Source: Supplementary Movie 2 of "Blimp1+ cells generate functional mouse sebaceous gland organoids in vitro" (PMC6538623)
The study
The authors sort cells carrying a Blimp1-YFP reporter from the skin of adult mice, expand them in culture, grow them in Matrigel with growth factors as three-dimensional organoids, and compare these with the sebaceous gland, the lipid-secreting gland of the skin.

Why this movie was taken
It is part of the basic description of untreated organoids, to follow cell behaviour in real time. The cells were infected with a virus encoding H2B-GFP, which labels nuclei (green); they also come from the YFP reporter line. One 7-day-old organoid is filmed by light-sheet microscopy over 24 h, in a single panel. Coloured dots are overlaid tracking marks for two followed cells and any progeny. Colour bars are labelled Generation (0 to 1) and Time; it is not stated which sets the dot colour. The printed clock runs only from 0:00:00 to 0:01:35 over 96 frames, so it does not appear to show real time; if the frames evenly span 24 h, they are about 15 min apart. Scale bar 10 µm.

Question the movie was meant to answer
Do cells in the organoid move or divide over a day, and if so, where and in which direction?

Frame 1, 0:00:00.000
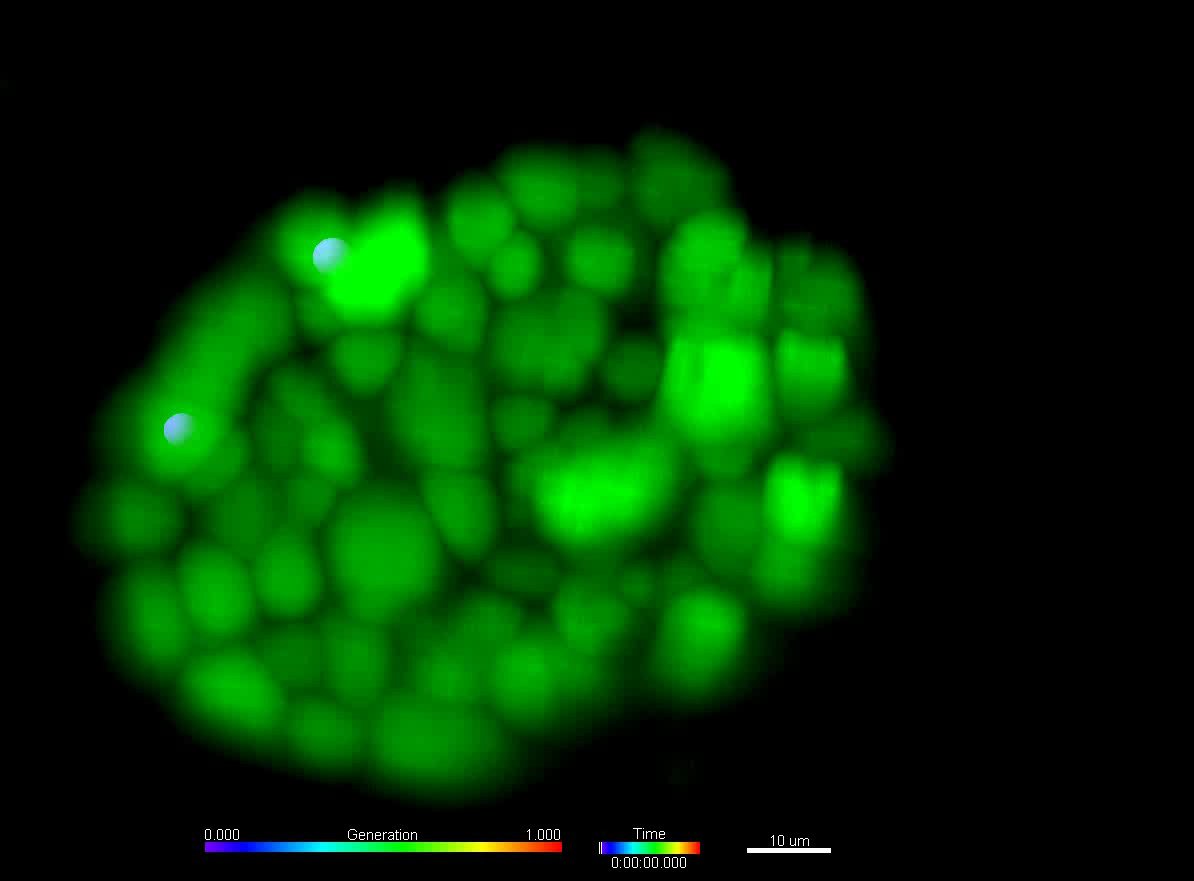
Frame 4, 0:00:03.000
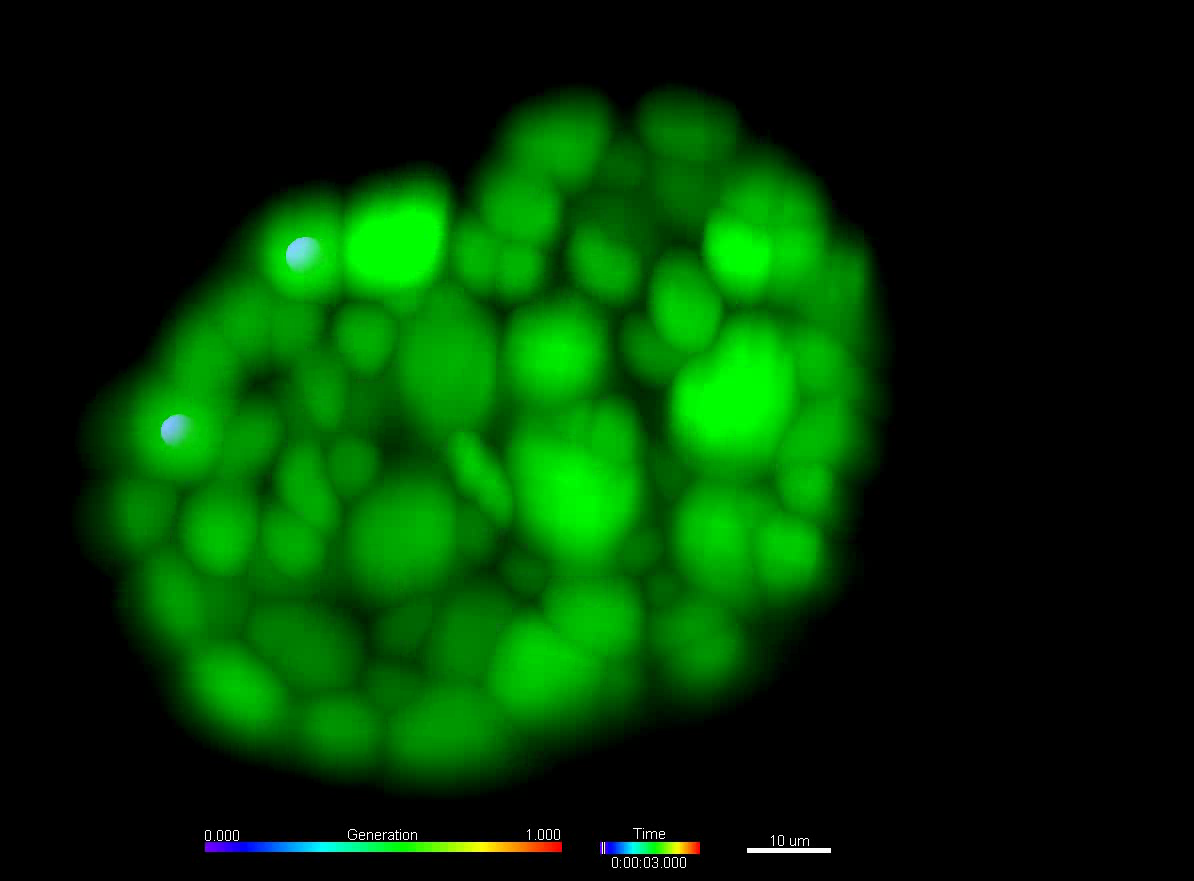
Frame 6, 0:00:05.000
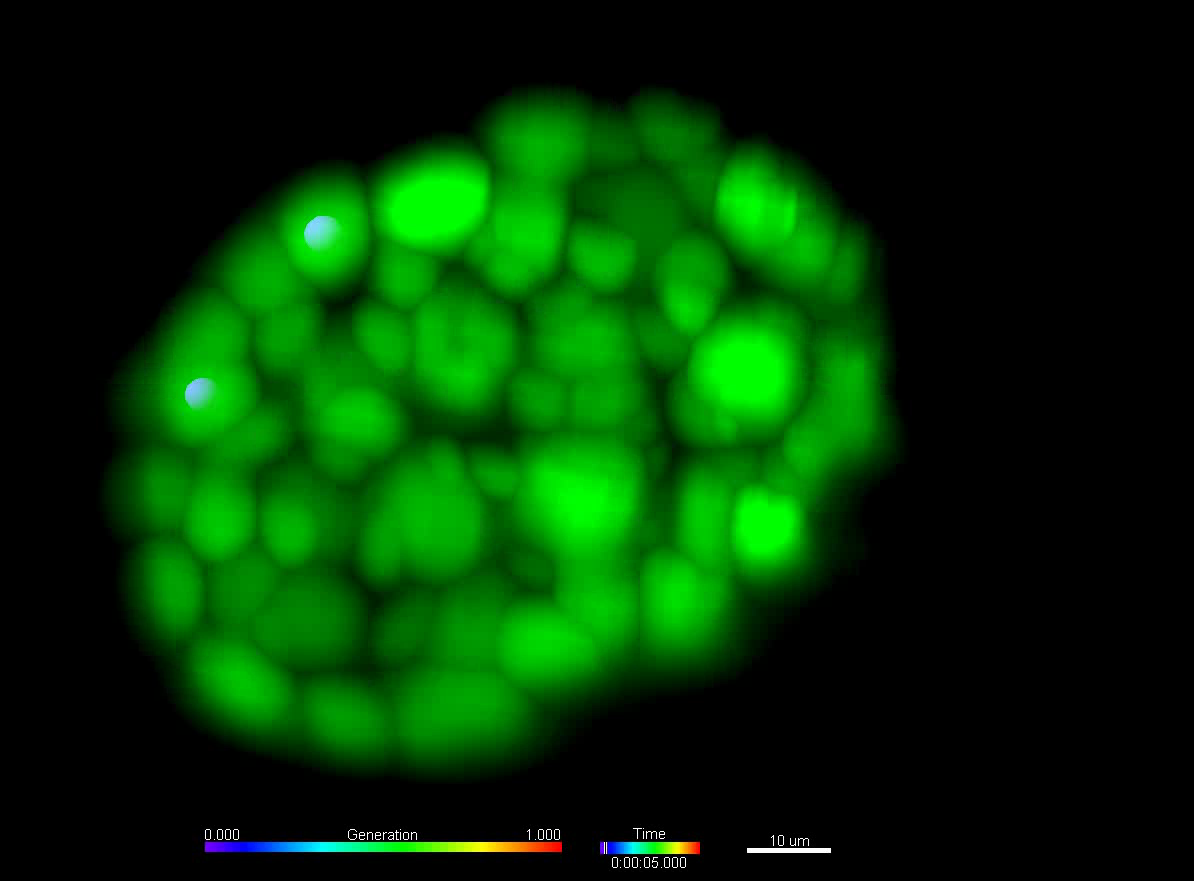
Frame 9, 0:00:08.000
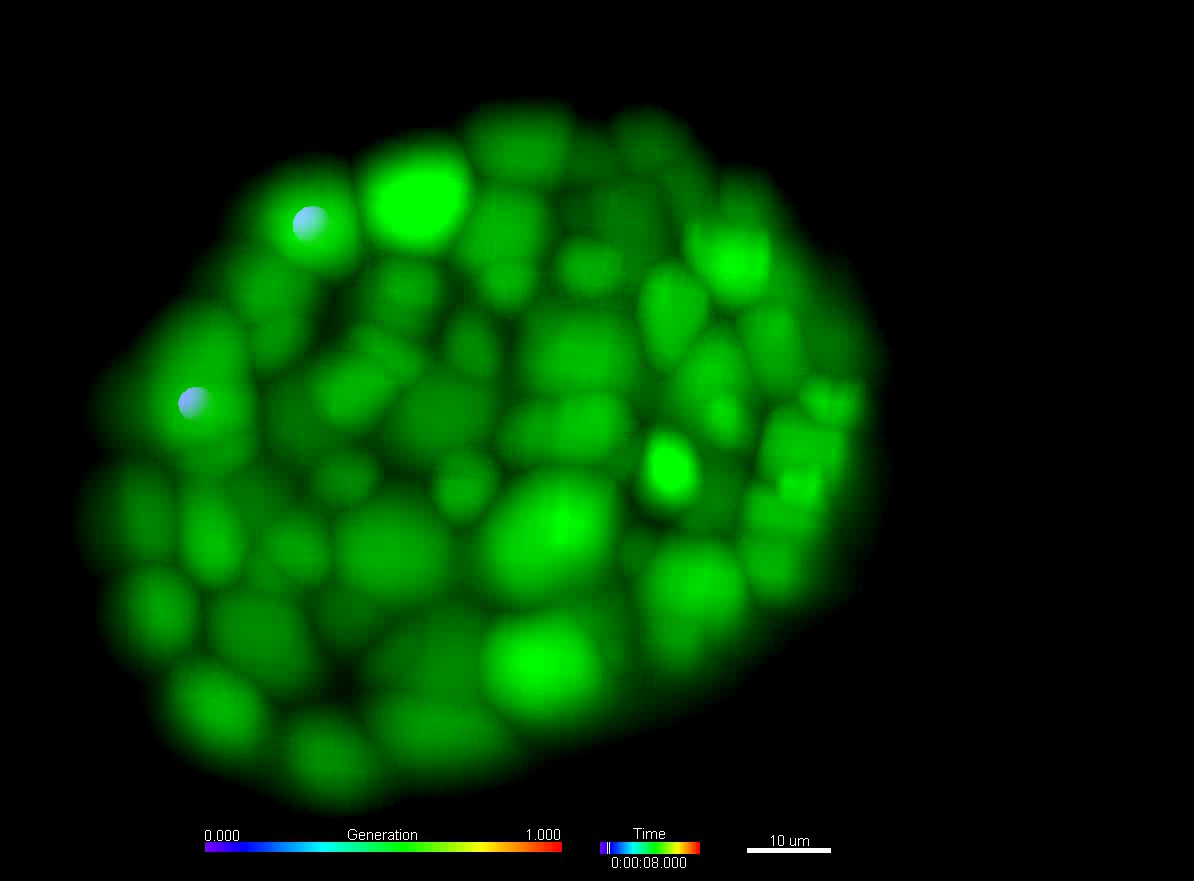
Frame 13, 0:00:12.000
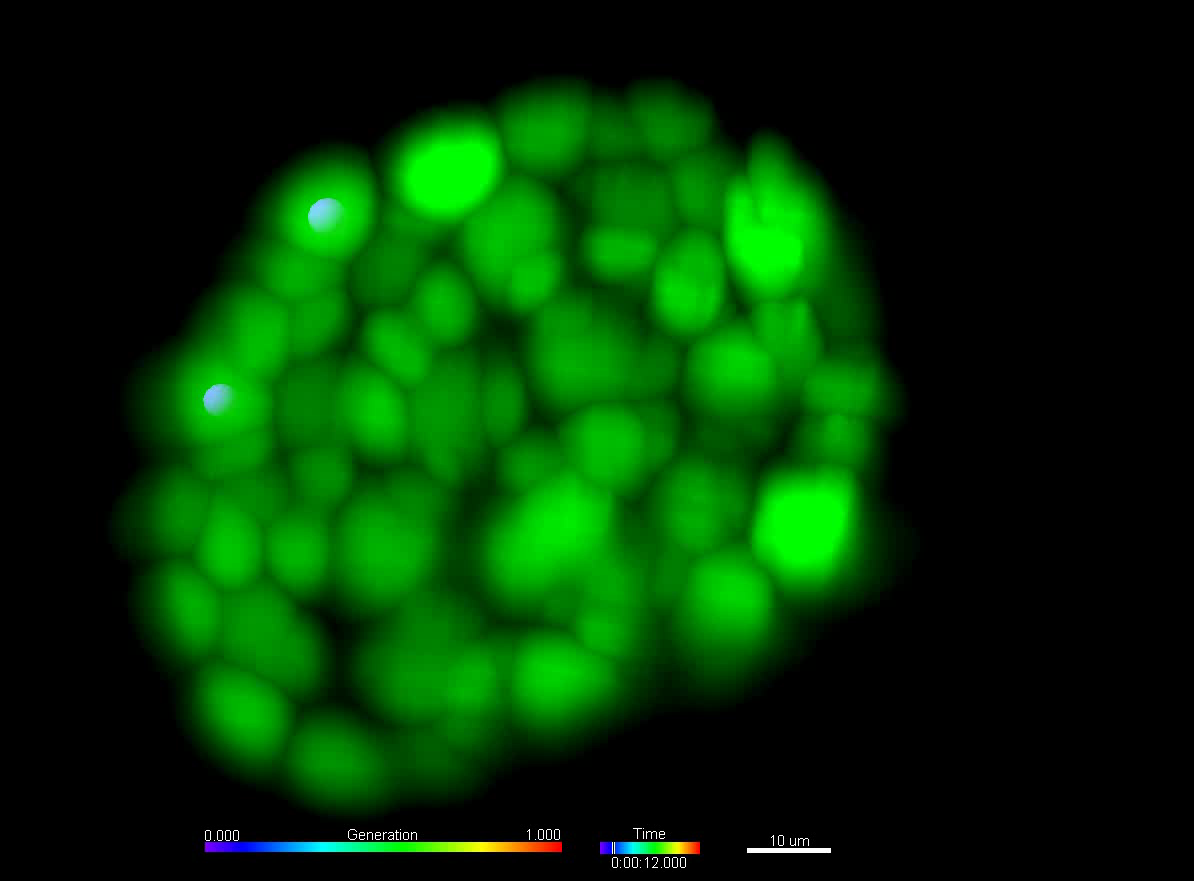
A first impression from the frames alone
The organoid expands mainly toward one pole, the pole where the later divisions occur. Seen: the base outline stays within a few µm all day. The pole with the upper tracked cell advances by roughly 15 µm or more and reaches the image border from about frame 74. The far flank advances by only about 5-6 µm. A static base argues against simple drift. Inference: growth is polarised rather than isotropic, and the advancing pole also holds the second tracked mitosis, a probable third, and a build-up of small nuclei. This could be an early bud or lobe, or local softening of the Matrigel. The earlier notes describe area growth but not its one-sidedness. Late growth there is probably underestimated because that pole is clipped. Distances are by eye from the contact sheets.

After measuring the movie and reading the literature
One side of the organoid moves outward, unevenly
In a day-long film of one skin-gland organoid, its upper side moves outward by about 18 micrometres or more while its base hardly moves, but the movement comes in bursts with a long pause and leaves the ball rounder, so the film does not establish a growing bud.

Three tests this finding needs could not be run: growth in three dimensions, motion against fixed beads, and a second live organoid. Everything below is one organoid in one movie.

The observation holds. The upper edge moves outward by at least 152 pixels, about 18 micrometres, before the image border cuts it off, while the base moves 1-4 micrometres; other thresholds give 136-155 pixels. About 115 degrees of upper outline gains 15-20 micrometres and the rest 6 or less (rescaled with). Drift is excluded: top-to-base height, which drift cannot change, grows from 75 to 94 micrometres.

The interpretation as polarised growth is only partly supported. The advance is uneven. Height rises about 7 micrometres by frames 9-15, gains 0.3 over frames 26-60, and jumps again near frame 72. I first read this as mainly two steps. The test did not allow that: two steps alone barely beat a steady ramp, and the best model gives about 9 micrometres to steps and 8 to a ramp, with autocorrelated residuals. Times assume 15 minutes per frame.

The later jump has visible company. Two neighbouring upper cells divide at frames 71-75 and the cap then sits further out beside a cleft. Cap nuclei move up while mid nuclei move down, though only two cap nuclei could be followed. But of four clear mitoses, two (left, frames 36-38; upper right, frames 29-31) show no lasting outline step, and the two that do share one event. The first jump has no clear cap mitosis; rotation or a changing view may contribute. So division accompanies one jump; cause is untested.

Two further measurements went against stronger stories. Dark interior space rises in both halves, with fading, so a cavity under the cap is not specific. A central nucleus sinks both before and well after the jump, so core retreat is not tied to it.

Overall the organoid gets rounder, axis ratio 1.39 to 1.16, though local irregularity peaks at frames 73-76 and at the end. A flattened ball filling out is the simplest reading, at about even odds. Three of four clear divisions lie in the advancing arc, which chance gives one time in ten.

The paper shows the lifted cap in Fig. 2i and movement vectors in Supplementary Fig. 4f but, in what I read, does not measure directional growth. The nearest outside result, gel-dependent spheroid shape, differs in cells and direction. The only other movie is a fixed stack.

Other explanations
1. Sustained polarised growth, early bud or lobe (about 20%). For: >= 18 um top against <= 4 um base; a ramp component of about 8 um remains in the best fit; cap stays out; late local irregularity. Against: almost no advance over f26-60 (0.3 um), broad 115 deg arc, rounder final shape.

2. Rotation or depth/view change bringing in a wider section (about 22% as main cause; likely contributor to f1-15). For: fast early rearrangement; fits for f1-21 give 2.7-6.5 deg rotation, but from only 7-13 nuclei. Against for the late jump: -0.3 deg, cap and mid nuclei move oppositely. Depth motion is not measurable here.

3. Stage drift (about 2%). Top-to-base height, which drift cannot change, still grows 19 um. Jitter of about 2 um exists; the f64-66 top excursion (54, then back to 81) is partly this.

4. Threshold, fading or display (about 2%). Green median falls 113 to 55, yet four thresholds agree.

5. Local Matrigel softening (about 4%). No matrix label: untested.

Division bias towards the advancing pole: 3 of 4 clear mitoses lie in the arc, chance 0.10; 3 of 5 with a doubtful right-flank one, 0.19. The arc was chosen after seeing the movie and mitoses were found by eye, so the bias is not established.

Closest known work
Nearest: PMC6538623 (source; passages, Fig. 1, Fig. 2, Supp. Fig. 4 opened). Same organoid, cap visible in Fig. 2i. Left as new: only the sector and time measurement of a one-sided, uneven advance in 1 organoid.

PMC4114546 (passages opened): tumour spheroids in gel become oblate in stiff gel, near-spherical in soft gel. Same: gel-related shape of a growing cell mass. Differs: tumour cells, no one-sided bursts; here the trend is towards round.

PMC9563482 (passages opened): stiff matrix induces protrusions in mammary acini. Differs: invasive protrusions on stiff collagen, not a broad cap in Matrigel.

PMC12324399 (passages opened): mitosis drives local neighbour exchange in intestinal organoids; daughters separate in about 9%. Differs: single-layered epithelium, no outline step.

PMC11398401 (passages opened): theory of anisotropic proliferation.

PMC13564620 (review, passages opened): describes these organoids; no growth polarity in the passages returned.

Not opened: PMC9388485.

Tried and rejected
"Mostly in two steps": withdrawn after a check. "Divisions lift the cap" as a rule: 2 of 4 mitoses, really 1 event. "Cavity under the cap": dark fraction rises in both halves. Regional phase correlation in the base looked locked at zero and was not used. A check outline cut the base at y 779; redone. The 10.3 px/um scale in a check was wrong; 8.4 used. Long early tracks kept only 7 of 30 seeds. Automatic mitosis counting not attempted because right-flank nuclei flicker with vertical streaks. Build-up of small nuclei not measured.

